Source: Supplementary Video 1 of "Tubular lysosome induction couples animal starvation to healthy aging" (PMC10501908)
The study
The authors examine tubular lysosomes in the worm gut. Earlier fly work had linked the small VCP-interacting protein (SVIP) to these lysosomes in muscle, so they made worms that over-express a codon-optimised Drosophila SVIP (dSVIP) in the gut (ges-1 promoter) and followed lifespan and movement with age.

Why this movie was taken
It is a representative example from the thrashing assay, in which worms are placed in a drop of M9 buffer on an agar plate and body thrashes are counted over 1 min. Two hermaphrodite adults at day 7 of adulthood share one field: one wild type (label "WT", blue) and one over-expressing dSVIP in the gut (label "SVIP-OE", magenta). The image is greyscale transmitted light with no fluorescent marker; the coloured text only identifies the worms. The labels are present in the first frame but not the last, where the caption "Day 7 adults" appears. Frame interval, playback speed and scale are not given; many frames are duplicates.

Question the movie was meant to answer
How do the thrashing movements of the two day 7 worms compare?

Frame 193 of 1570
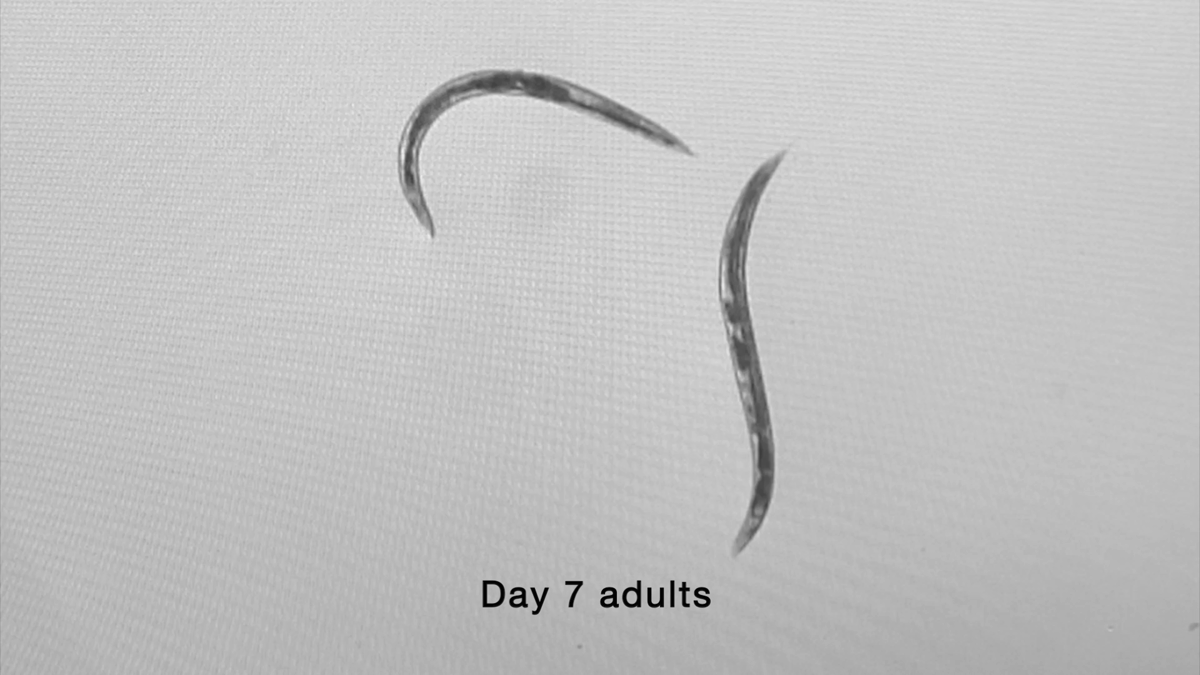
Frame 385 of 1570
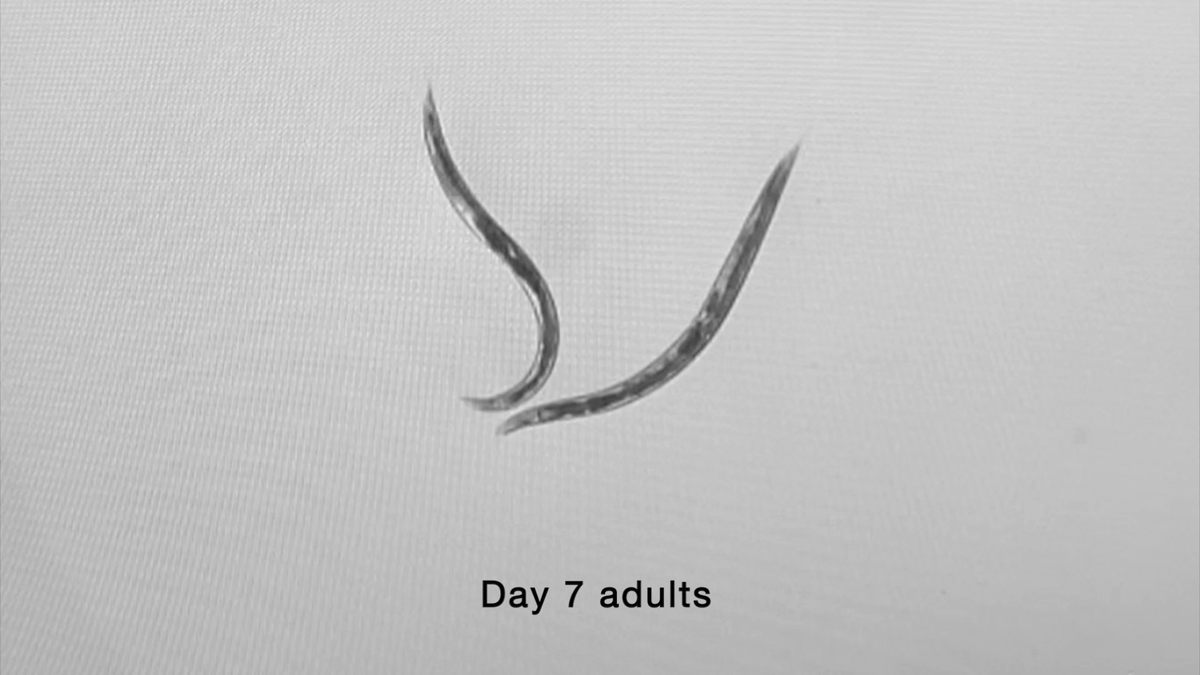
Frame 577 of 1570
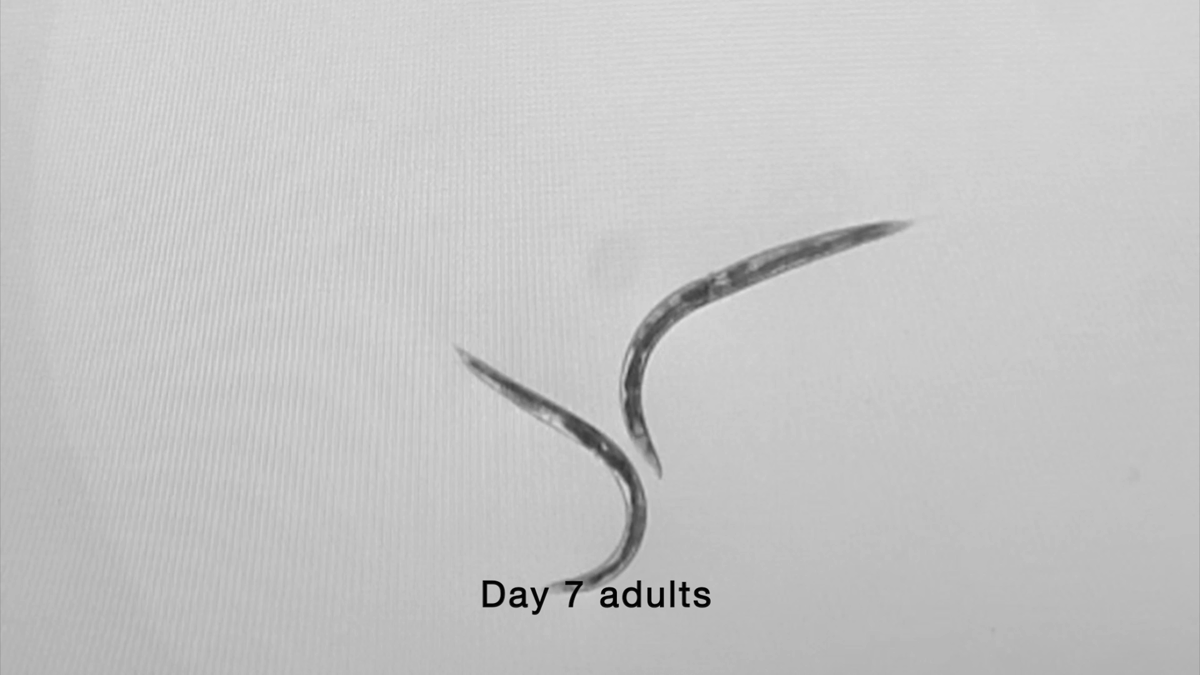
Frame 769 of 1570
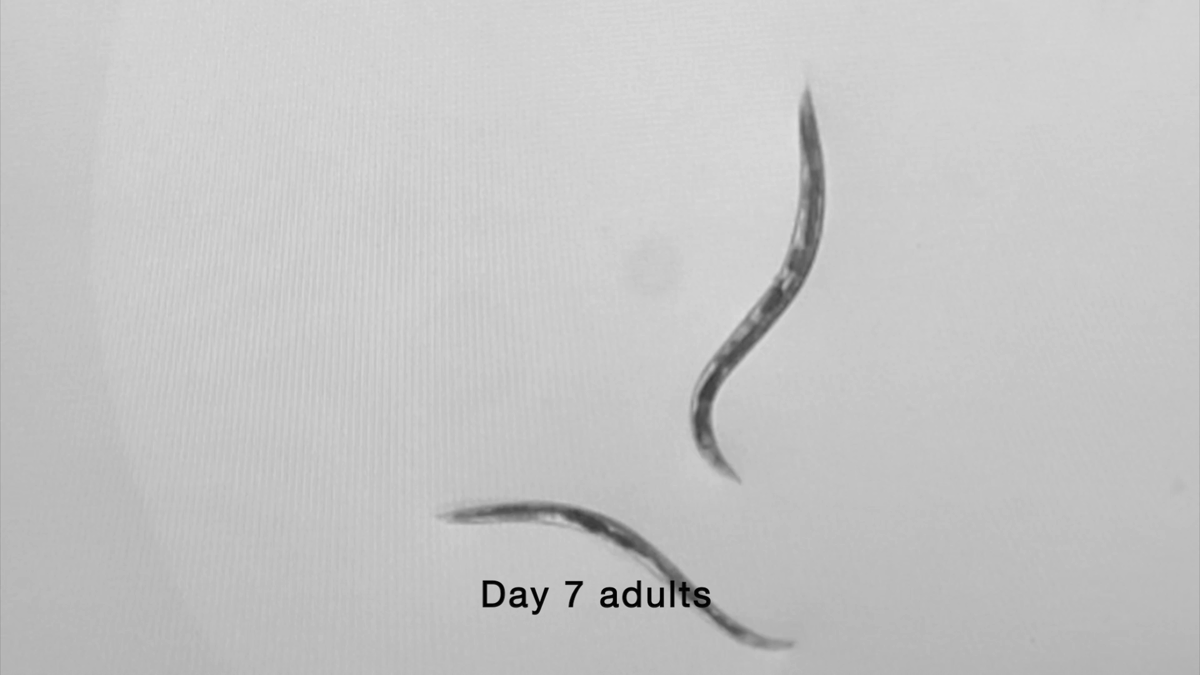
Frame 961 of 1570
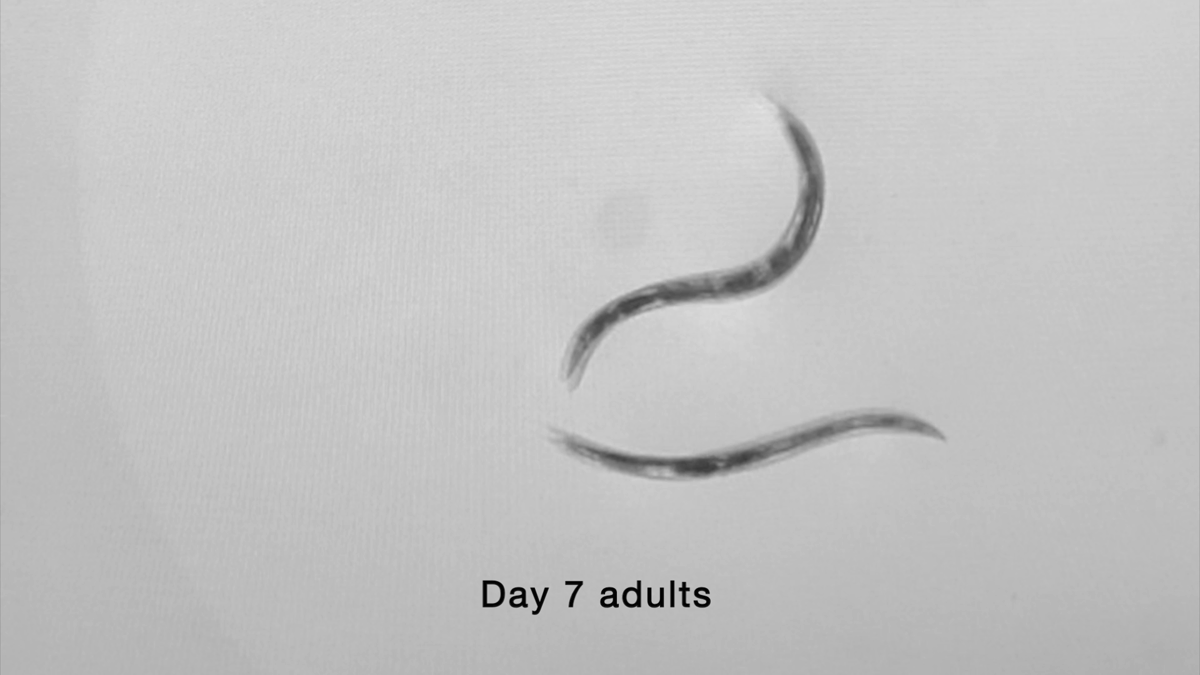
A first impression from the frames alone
Twofold thrashing gap comes from how often the head switches sides, not from bend depth or bend travel speed. Seen: SVIP-OE repeats strokes about every 20-27 frames and the wild type about every 37-45 at its steadiest, yet both reach deep bends (wild type at 878, 1010, 1361; SVIP-OE at 922, 1142). The notes estimate that a bend crosses the mid-body in about six frames in both. Inference: at day 7 the rhythm generator or switching threshold may slow before muscle force or wave conduction. A one-minute thrash count cannot separate these, so it matters what intestinal dSVIP would be preserving. Two animals cannot show genotype causation.

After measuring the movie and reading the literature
Slower old worm: longer strokes, nearly normal bend depth
In one pair of day 7 worms, the normal worm takes about 1.7 times as long per swim stroke as the modified worm while bending 5-15% less deeply; its bends also travel more slowly, strongly so in the front third and only slightly in mid-body, and it pauses and swims backward more.

Does the slower day 7 wild-type worm thrash less because it starts strokes less often, bends less, or passes bends along more slowly? This is one worm against one, so cause is out of reach. I built head-to-tail curvature kymographs of both.

Parts of the first reader's claim fail. Bends travel more slowly in the wild type in 7 of 7 body segments, by 1.16 to 1.66 times, and under all four curvature fits. The front third is clearest, without overlap between 8 and 6 forward windows. Only one central segment has overlapping intervals in most fits. A bend also switches sides more slowly: 10 frames against 6.5, at 0.6 of the peak rate. Mid-body depth is 15% lower, with an interval excluding equality. The cited deep wild-type bends belong to turning bouts after backward swimming.

What survives is a comparison of sizes. Half-strokes take 19 frames (n=20) against 11 (n=57), 1.73 times longer, and 1.68 when contacts are excluded. Near-head depth does not differ measurably, and travel over the middle and rear body slows only 1.16 times. Synthetic curves and rendered worms show that proportional slowing would have been seen. Within worms, travel does vary with stroke interval in two of three, less than proportionally. Whole-movie bends are 46 against 97, and the wild type is near motionless 14% of the time, so a one-minute count also mixes in gait state.

The inference that a rhythm generator or threshold fails before muscle is untested. The wild-type stroke is a slow near-sine without dwell, which slower muscle or a stiffer body would also give (inference from the model). The paper's muscle data are mixed at day 5. At day 10 the wild type barely propagates, so the comparison cannot be repeated.

The source paper plots thrash rate only in the dSVIP figures opened; its Reporting Summary could not be read. The nearest opened paper already reports slowed cycles with relatively preserved waveform in ageing worms, and a RAGA-1/TORC1 mutant that stays faster. CeleST finds wave number rising with age, whereas here the slower worm carries a longer wave; that is a lead only. I score this as a modest new case of a known pattern.

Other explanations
All untested for cause.
1) Slower muscle activation or a stiffer body. For: bending rate 0.6, near-sinusoidal stroke without dwell, slower travel in every segment, mid-body depth 0.85. In the relaxation-oscillator model bending and muscle time constants as well as the threshold shape the rhythm. Against: near-head depth kept; actin equal at day 5. About 35%.
2) Rhythm or threshold slowing (first reader). For: near-head depth kept, s=12-46 travel slows much less than the rhythm. Against: no dwell, front-third travel slows by the same factor as the rhythm (1.66 vs 1.73). About 25%.
3) Gait state (pauses, reversals, turns). For: WT pause at about 570-690 and backward waves at 700-815 and 1230-1340. Against: the gap remains in forward bouts. About 10% as the main cause of the forward gap; it does add to the whole-movie gap.
4) Body size or individual variation. For: WT 418 vs 383 px long, wider; movie ratio 1.7-2.1 exceeds the paper's day 7 ratio of about 1.4. Against: direction matches n=10 means. About 25%.
5) Contact between worms. Tested: removing the half-cycles with contact leaves 1.68. Under 5%.
6) Sampling, segmentation or fit artefact. Tested: four fits and rendered worms. Under 5% for frequency and front-third travel; for s=18-30 the sign is stable but the size (1.15-1.37) is not.

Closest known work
Nearest, opened: PMC2877737 (raga-1). Ageing swimming N2 show 'dramatic slowing of the swim cycle with relative preservation of waveform'; a RAGA-1/TORC1 mutant swims faster in old age with similar waveform; nerve versus muscle left open. Same: rate differs far more than bend form. Differs: another gene, cohorts followed over life, reversals excluded; no separate wave speed in the passages read. LEFT AS NEW: only the numbers for one dSVIP/WT pair, split by body region.
PMC4102393 (CeleST; opened): wave initiation rate falls with age; body wave number, asymmetry and curling rise. Here the slower worm has fewer waves on the body (wavelength 1.8-2.4 L vs 1.2-1.7 L), opposite to that trend, but 1 vs 1 and no young worm.
PMC8560089 (opened): threshold relaxation oscillator; no ageing match seen in the passages returned.
PMC11568451 (human SVIP in worm gut; opened): thrash rates; no kinematics in the passages read.
PMC12181165 (WormRACER) and PMC4277086: listing only, not opened.

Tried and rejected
My earlier reading that mid-body travel is nearly equal and only the front third is slow: narrowed, because rear segments are slower too. Dwell at peak bend as the cause of slow strokes: rejected for steady WT swimming. Contact as the cause: rejected. Curvature-fit or midline artefact as the cause of front-third slowing: rejected. First segmentation lost frames to body holes, contacts and caption overlap, replaced in a check. Front tracking under-counts slow fronts (15 of about 36 in one synthetic case), so counts use extrema. In SVIP-OE window 76-140 the mid and rear lags locked onto the wrong cycle and were ignored. The rendered-worm test read amplitudes and travel low (travel by about 8%), similarly for both worm types. Time per frame is unknown; only every third frame was available, and the sharpest loops are missing or interpolated.

